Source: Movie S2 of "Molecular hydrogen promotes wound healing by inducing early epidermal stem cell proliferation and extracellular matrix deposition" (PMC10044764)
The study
The authors treat skin wounds in mice with hydrogen gas (H2), and treat cultured human cells with H2-rich medium, to test what H2 does to wound healing and to the cell types involved.

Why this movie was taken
It is the untreated control, in normal medium, for a partner movie of the same cells in H2 medium. The cells are HPF (CCC-HPF-1), a human embryonic lung fibroblast line, seeded at 5000 per well in a clear-bottomed 96-well plate. They are labelled with Actin-GFP (green, reports actin) and filmed on a Cytation 5 live-cell imager; a single fluorescence panel is shown. Images were taken every hour within 24 h. The caption says the video was built from the 0, 4, 8, 12, 16, 20 and 24 h images, but the file has 25 frames, so the exact frame interval is unsure. No clock is printed. Scale bar 1000 µm (the caption writes μM).

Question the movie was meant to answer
How much do these fibroblasts move over about a day in normal medium, as a baseline for comparison with H2 medium?

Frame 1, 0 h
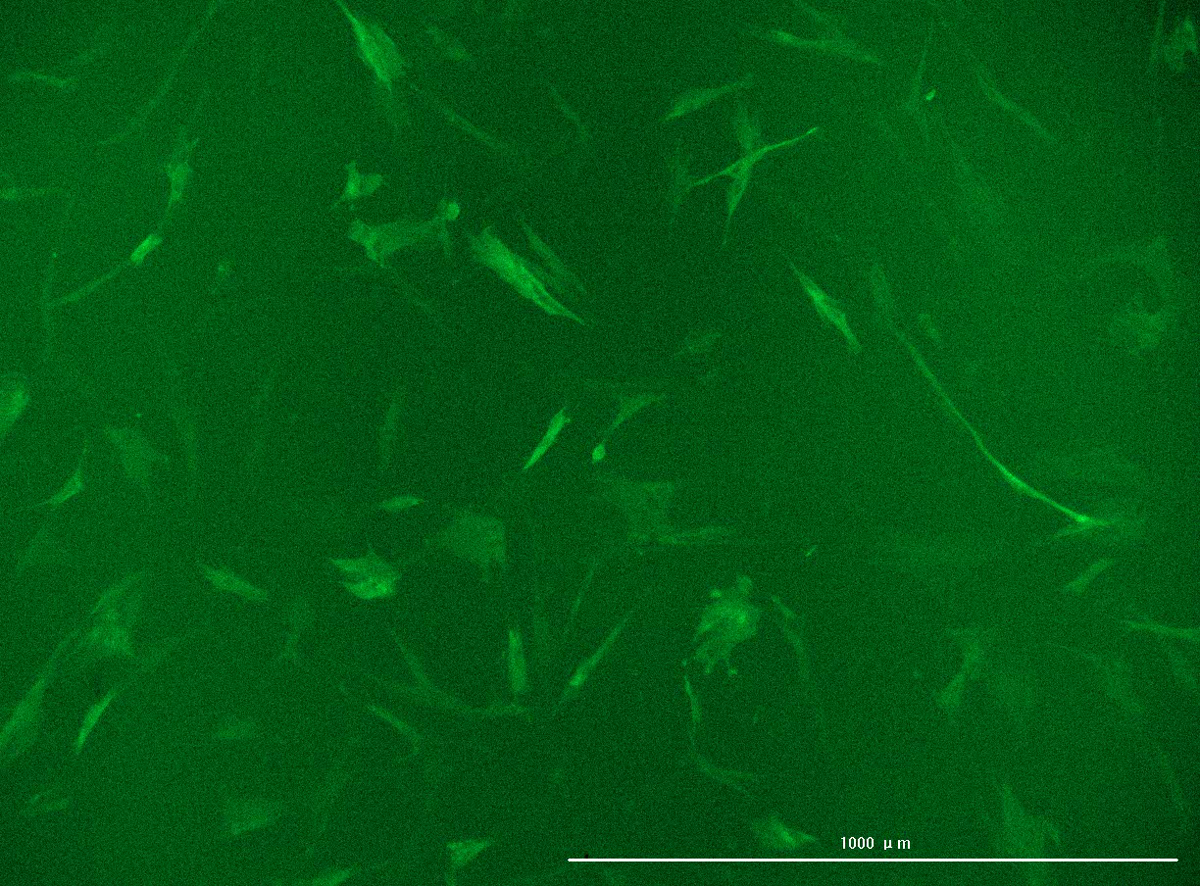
These human lung fibroblasts are already attached, spread and polarised, so the day of filming starts from a population equipped to crawl. A fibroblast moves by polymerising actin at its front to push out a lamellipodium, gripping the substrate through integrin adhesions, and pulling its body and tail forward with myosin II acting on actin bundles. In a wound, this machinery brings fibroblasts in to lay down and contract new matrix. Here there is no wound edge or applied gradient, so the movie probes their spontaneous motility in normal medium, the baseline for H2.

Actin-GFP shows spindle-shaped cells, roughly 100–200 µm long, among broader, many-cornered ones, with long axes in many directions, so no common alignment guides them yet. Roughly 100 cells are visible, but 5000 evenly seeded in a standard 96-well well would put several hundred in a field this size; unless many were lost, the apparent gaps may hold unlabelled or dim cells, so contacts cannot be fully judged. One process runs about 500 µm to a bright, splayed end; it is probably a stretched tail or a very elongated cell, though two cells end to end could look the same. Actin-GFP brightness differs widely between cells, which probably reflects reporter level and cell thickness more than motility. A single frame cannot show which end of a cell leads, or whether it is moving.

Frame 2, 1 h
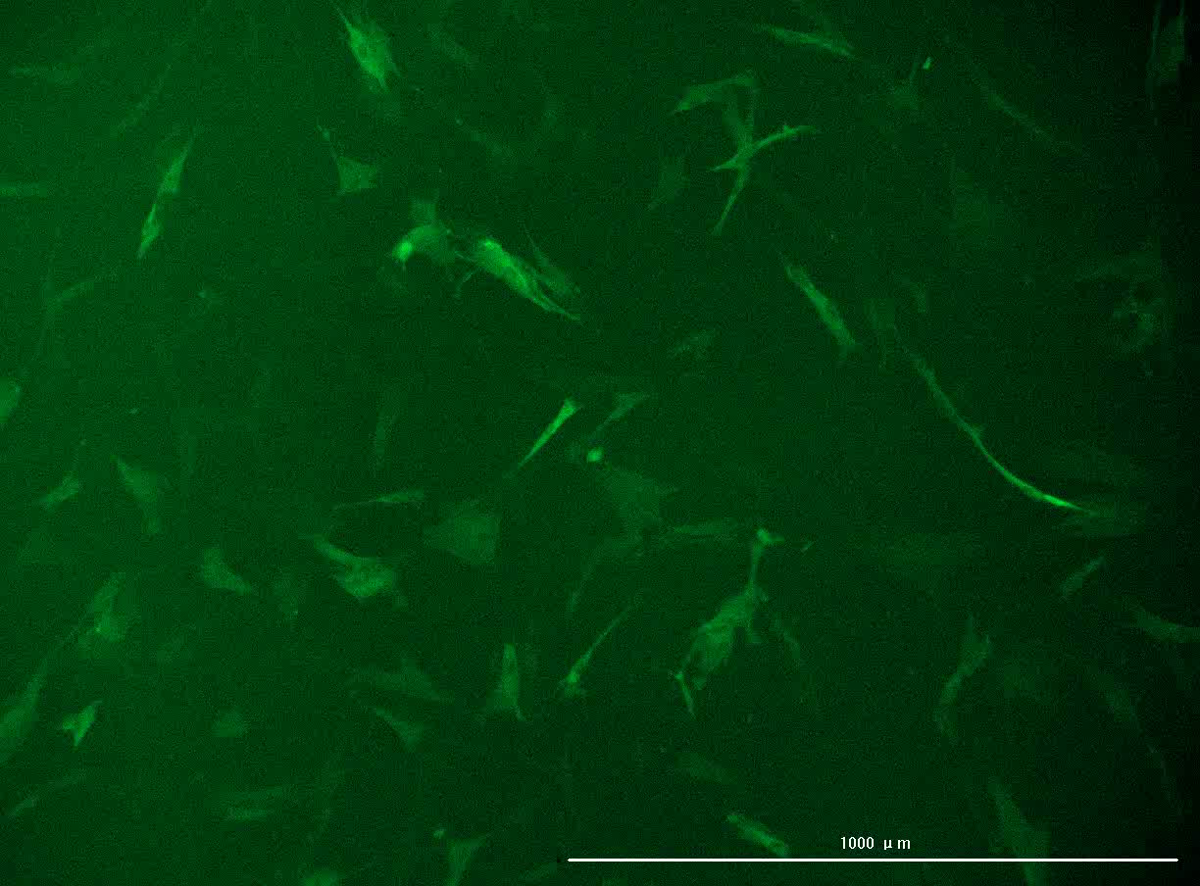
The fibroblasts are reshaping their actin far more than they are travelling: most stay near their starting places while they put out and withdraw processes in different directions. That fits spontaneous, undirected motility, with Rac- and Arp2/3-driven protrusion probably competing with myosin II contraction at opposite ends of each cell.

The compact, ragged-edged cell in the lower centre has stretched into an elongated body with a long upper process ending in a small splayed tip, tens of micrometres beyond its old edge. Near the upper centre, a broad cell has withdrawn its far side by about 80 µm and now abuts its bright neighbour. Several spindles have widened at one end into fans, probably new lamellipodia. The very long process has lost its splayed tip and thickened along its upper part, consistent with partial retraction, though one cell or two remains unsettled. The background also dropped, so dimmer actin-GFP here is not evidence of actin loss.

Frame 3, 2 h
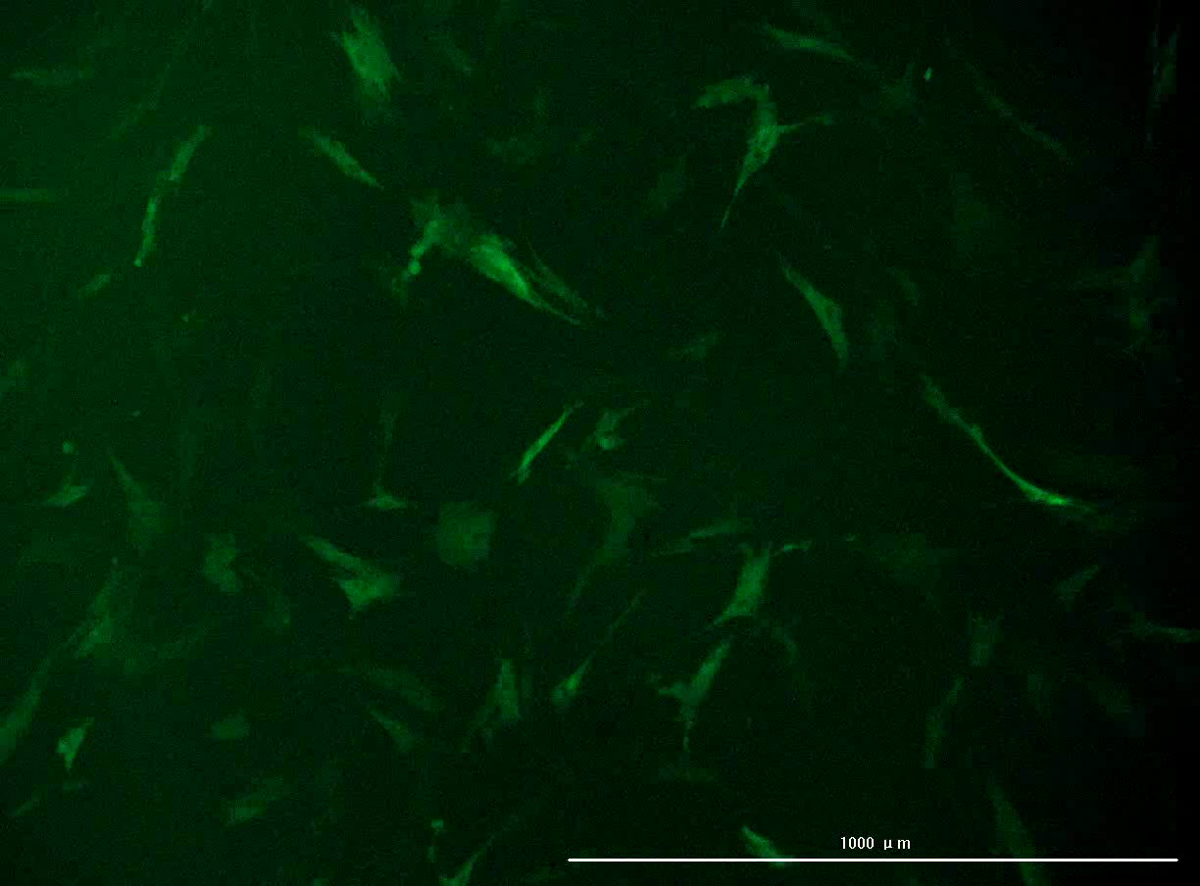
The fibroblasts are still remodelling more than they travel, but contacts and polarity are now visibly changing. The elongated body in the lower centre has become two separate polarised bodies with a narrow gap between them. I earlier read it as one stretched cell, but it was probably two overlapping cells, whose parting would fit contact inhibition of locomotion. A recent division is possible, though no rounded mitotic cell was caught.

A central spindle, fanned at its upper end an hour ago, has narrowed there and broadened at its lower end, suggesting that its protrusive front has switched ends, as can happen without a guiding cue. Near the upper left, a triangular cell has collapsed into a spindle. The broad cell beside its bright neighbour has pulled further in, leaving a beaded strand that is probably a retracting tail. The very long process has shortened by roughly 50 µm from its upper end while its lower part has thickened, favouring one cell hauling in a tail by myosin II contraction.

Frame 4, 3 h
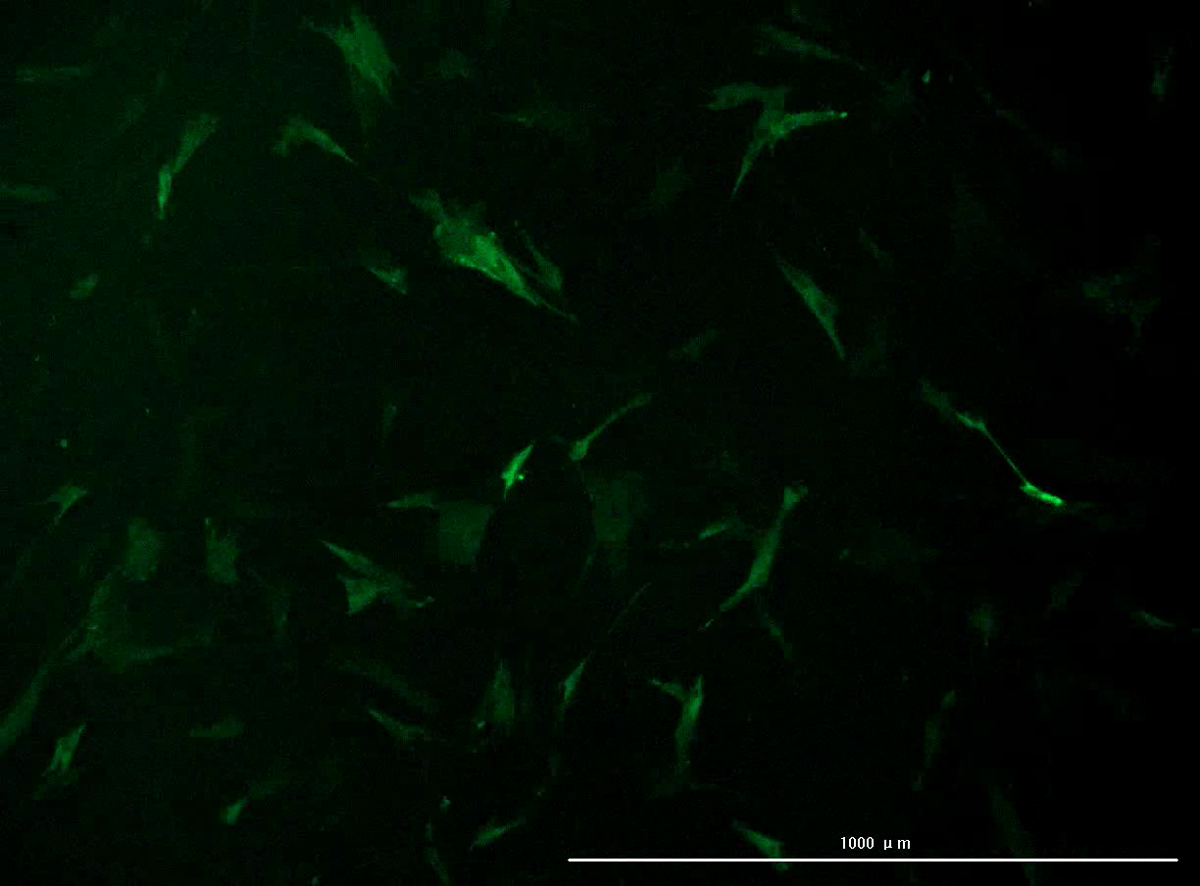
Several fibroblasts are now converting reshaping into real displacement, as front extension is matched by rear withdrawal. The clearest are the two bodies that parted at the lower centre: one advanced about 70 µm while stretching to about 250 µm, the other moved about 55 µm the opposite way, and the distance between their centres grew from roughly 170 to 290 µm. Mutual departure fits contact inhibition of locomotion, known in embryonic fibroblasts (PMC4761371), though a missed division could also end this way. A cell near the upper left has spread a fan at one end while its narrow end followed, carrying it about 65 µm. Its elongated neighbour has pulled its lower end in by roughly 80 µm while its upper part broadened. The multi-armed cell at upper right has thickened its thin side process into a substantial arm as its lower tail shortened, probably because new adhesions stabilised one protrusion.

The very long cell now holds most of its actin-GFP in two end regions joined by a thin, straight strand. Straightening of the former curve suggests tension between anchored ends, so my single-cell tail-retraction reading is less secure: two separating cells could look alike.

The central spindle has contracted into a compact, bright body while other cells elongate, so movement remains uncoordinated.

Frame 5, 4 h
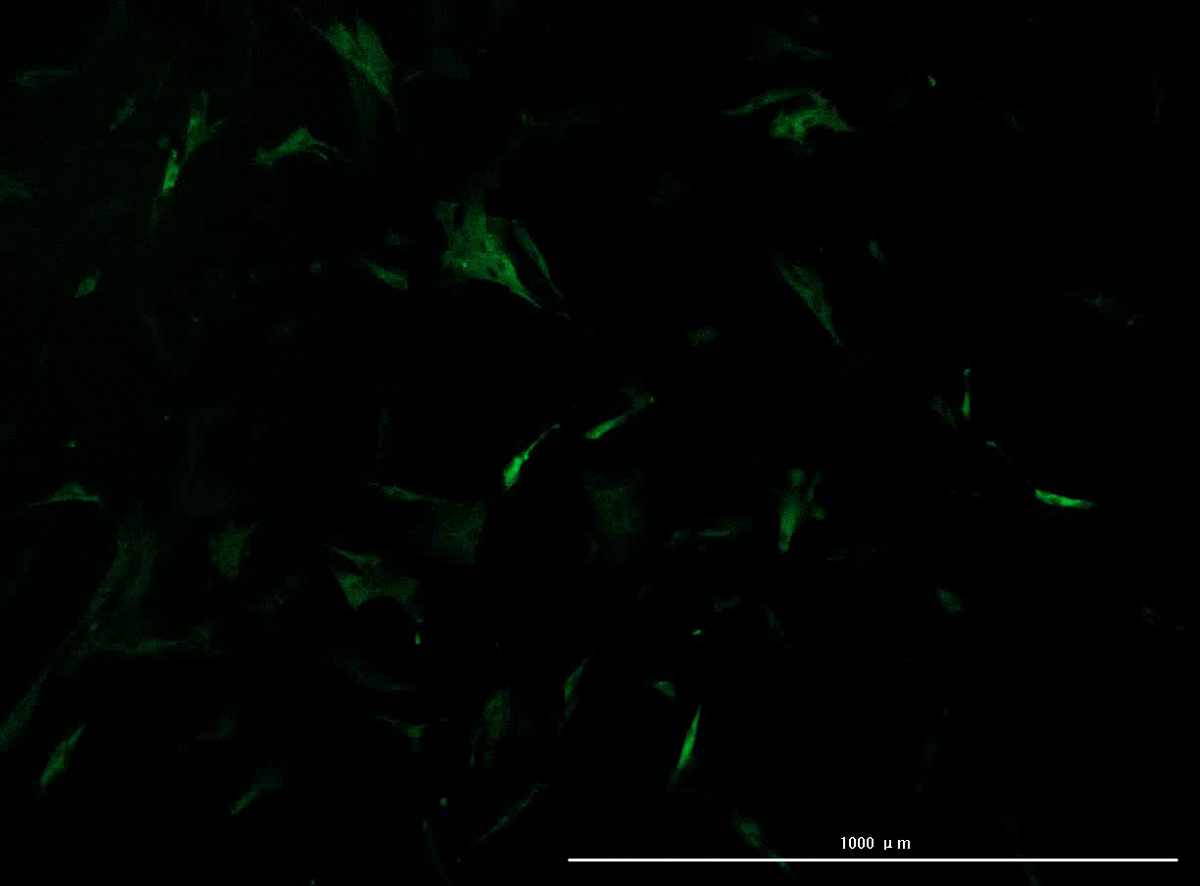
Stretched fibroblasts are now releasing their rears, so tension stored in long processes is converted into shortening and some net travel. The very long structure has resolved into two bright bodies. Its lower body sits about 50 µm further away, its upper one has become a compact spindle pointing in a new direction, and only a faint trace with a small knob lies between them. This favours two cells pulling apart and corrects my single-cell reading; whether they were daughters of a division or neighbours in contact is unknown.

The long cell at right of centre, the upper member of the lower-centre pair, has drawn in its lower tail by roughly 150 µm, while its upper end advanced only slightly and sprouted side processes. Adhesion release and myosin II recoil probably outpaced protrusion. Its former partner narrowed into a spindle and moved about 60 µm further off, so the two now lie roughly 400 µm apart. The multi-armed cell at upper right has likewise lost its long tail and gathered its actin-GFP around the arm that thickened earlier.

The compact central cell is re-extending, with a process about 50 µm longer. The background now sits at the display's black level over more than half the field, which clips thin or dim cell parts, so their fading is not evidence of actin loss.

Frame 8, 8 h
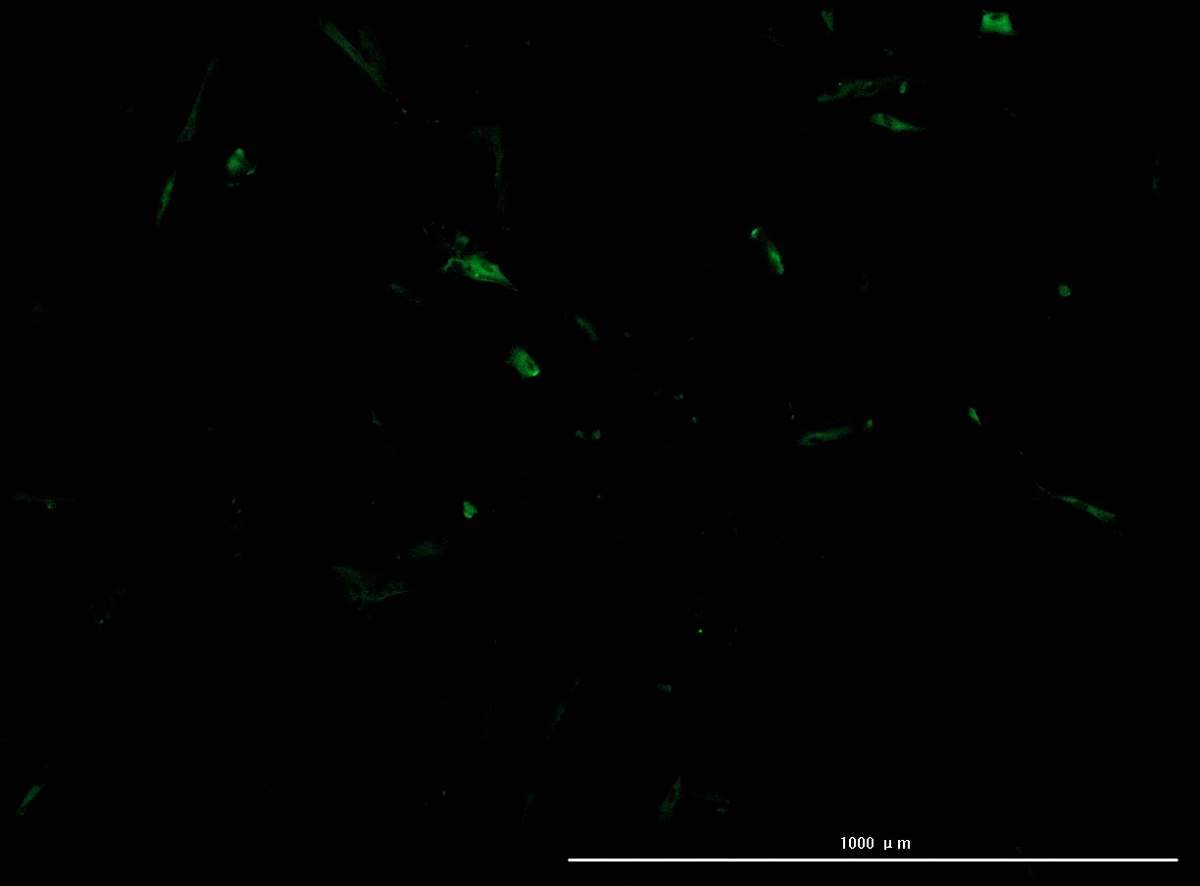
A few fibroblasts now travel clearly. The multi-armed cell at upper right has become a spindle and moved about 140 µm, its elongated neighbour going the same way. The compact central cell and the long cell at right of centre moved roughly 165 and 140 µm, turning and reshaping as they went. Cells elsewhere barely moved, so this is individual crawling rather than drift, averaging about 45–55 µm per hour if frames are hourly, with one step by the central cell of about 75 µm.

A bright cell at upper left rounded up, then re-elongated with no obvious daughter, which suggests contraction and respreading; the central cell also ends short and thick, so some compaction is real. The broad upper mass has parted into at least two cells, the lower one looking shrunken and ragged.

Many faint, broad cells are no longer visible, and a bright spindle near the centre has dwindled to small spots. The background now lies below the display's black level nearly everywhere, which by itself would erase thin, dim cells and trim the margins of others, while the brightest cells keep their intensity. The general look of compaction and loss is therefore probably largely a display effect. Detachment, phototoxic stress or death remain possible for individual cells but are not shown.

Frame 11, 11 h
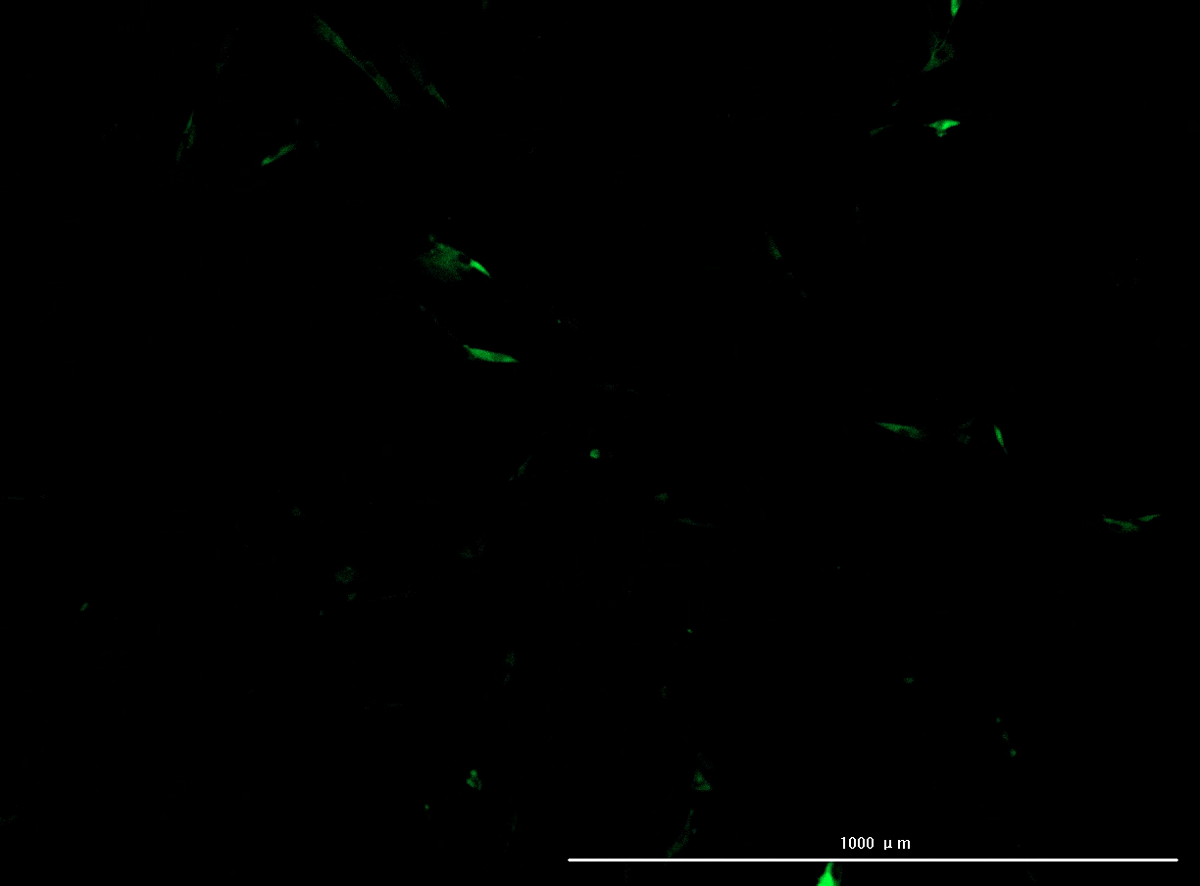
The brighter fibroblasts are cycling between compact and extended shapes, and some turn those cycles into travel. The cell right of centre spread a fan, narrowed into a spindle and moved about 120 µm; the faster last step fits rear release. At upper right, a spindle stretched to about 150 µm before shortening around a body some 85 µm further on, probably as myosin II pulled the rear in. The compact central cell re-elongated but shifted only about 55 µm, so motility differs between cells. The ragged upper cell also respread, with a bright, narrow body now against its edge, probably an overlapping neighbour.

This recovery shows that compaction can be reversible, weakening my stress or death reading for these cells, though fading cells and small remnants keep it open elsewhere.

At far right, one cell contracted into a compact bright body, then appeared as two adjacent narrow bodies. Division is possible, but one two-armed cell or an overlapping neighbour could look alike without a nuclear marker.

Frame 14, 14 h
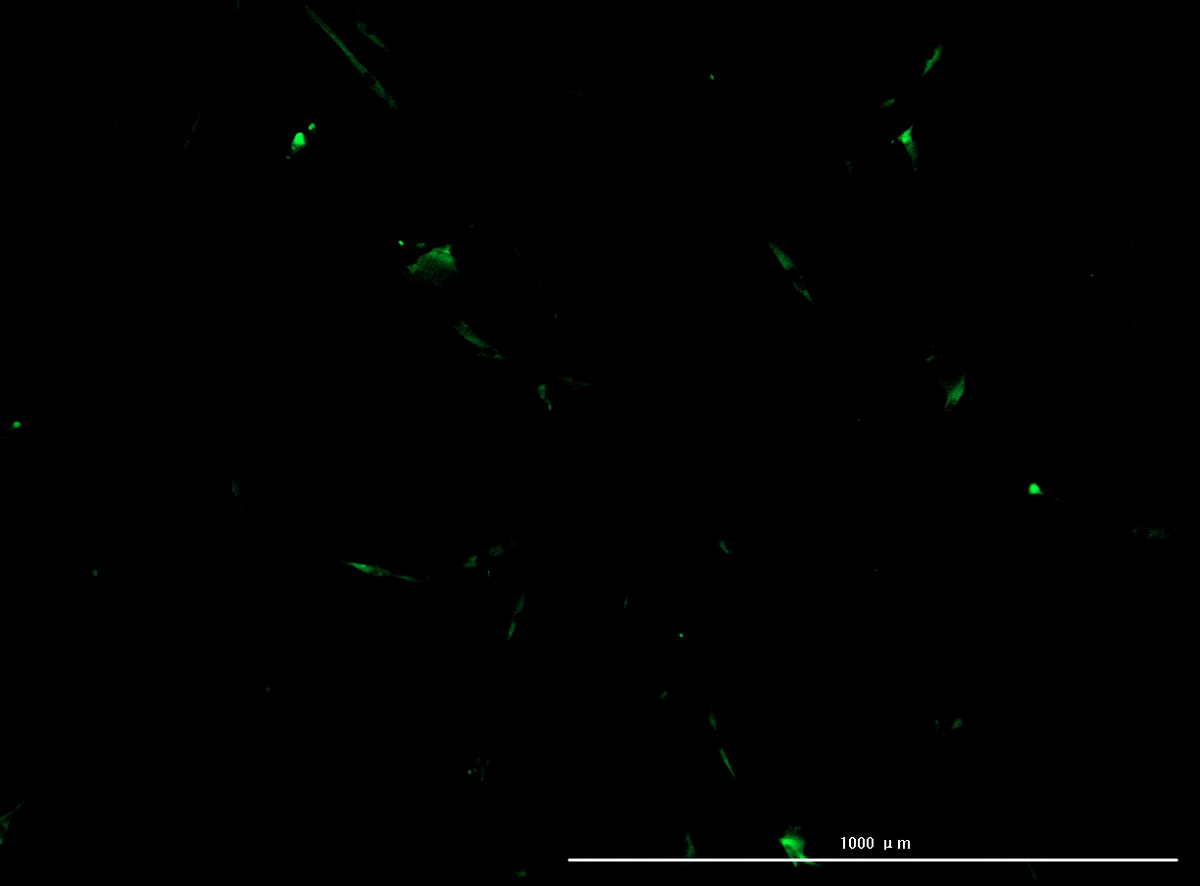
Many fibroblasts are still cycling between contraction and spreading, and one now makes the most mitosis-like shape change so far. The compact bright cell at upper right moved about 70 µm and stretched into a spindle, rounded into a smooth sphere roughly 25 µm across, then respread within an hour as the angular, tailed cell seen now. Mitotic cells round as RhoA-driven cortical tension rises, but no separate daughters are clear, so division remains unproven.

The narrow cell at right moved about 75 µm, then slowed and drew most of its actin-GFP into a compact body trailing a thin tail, which suggests rear contraction or early rounding. The spindle beside it gave way to a clustered, then broad cell, possibly overlapping a faint neighbour.

Several dim cells, including one lower left of centre now about 130 µm long, have respread and brightened, further weakening widespread loss as an explanation. The far-right pair faded without separating, so division there gains no support.

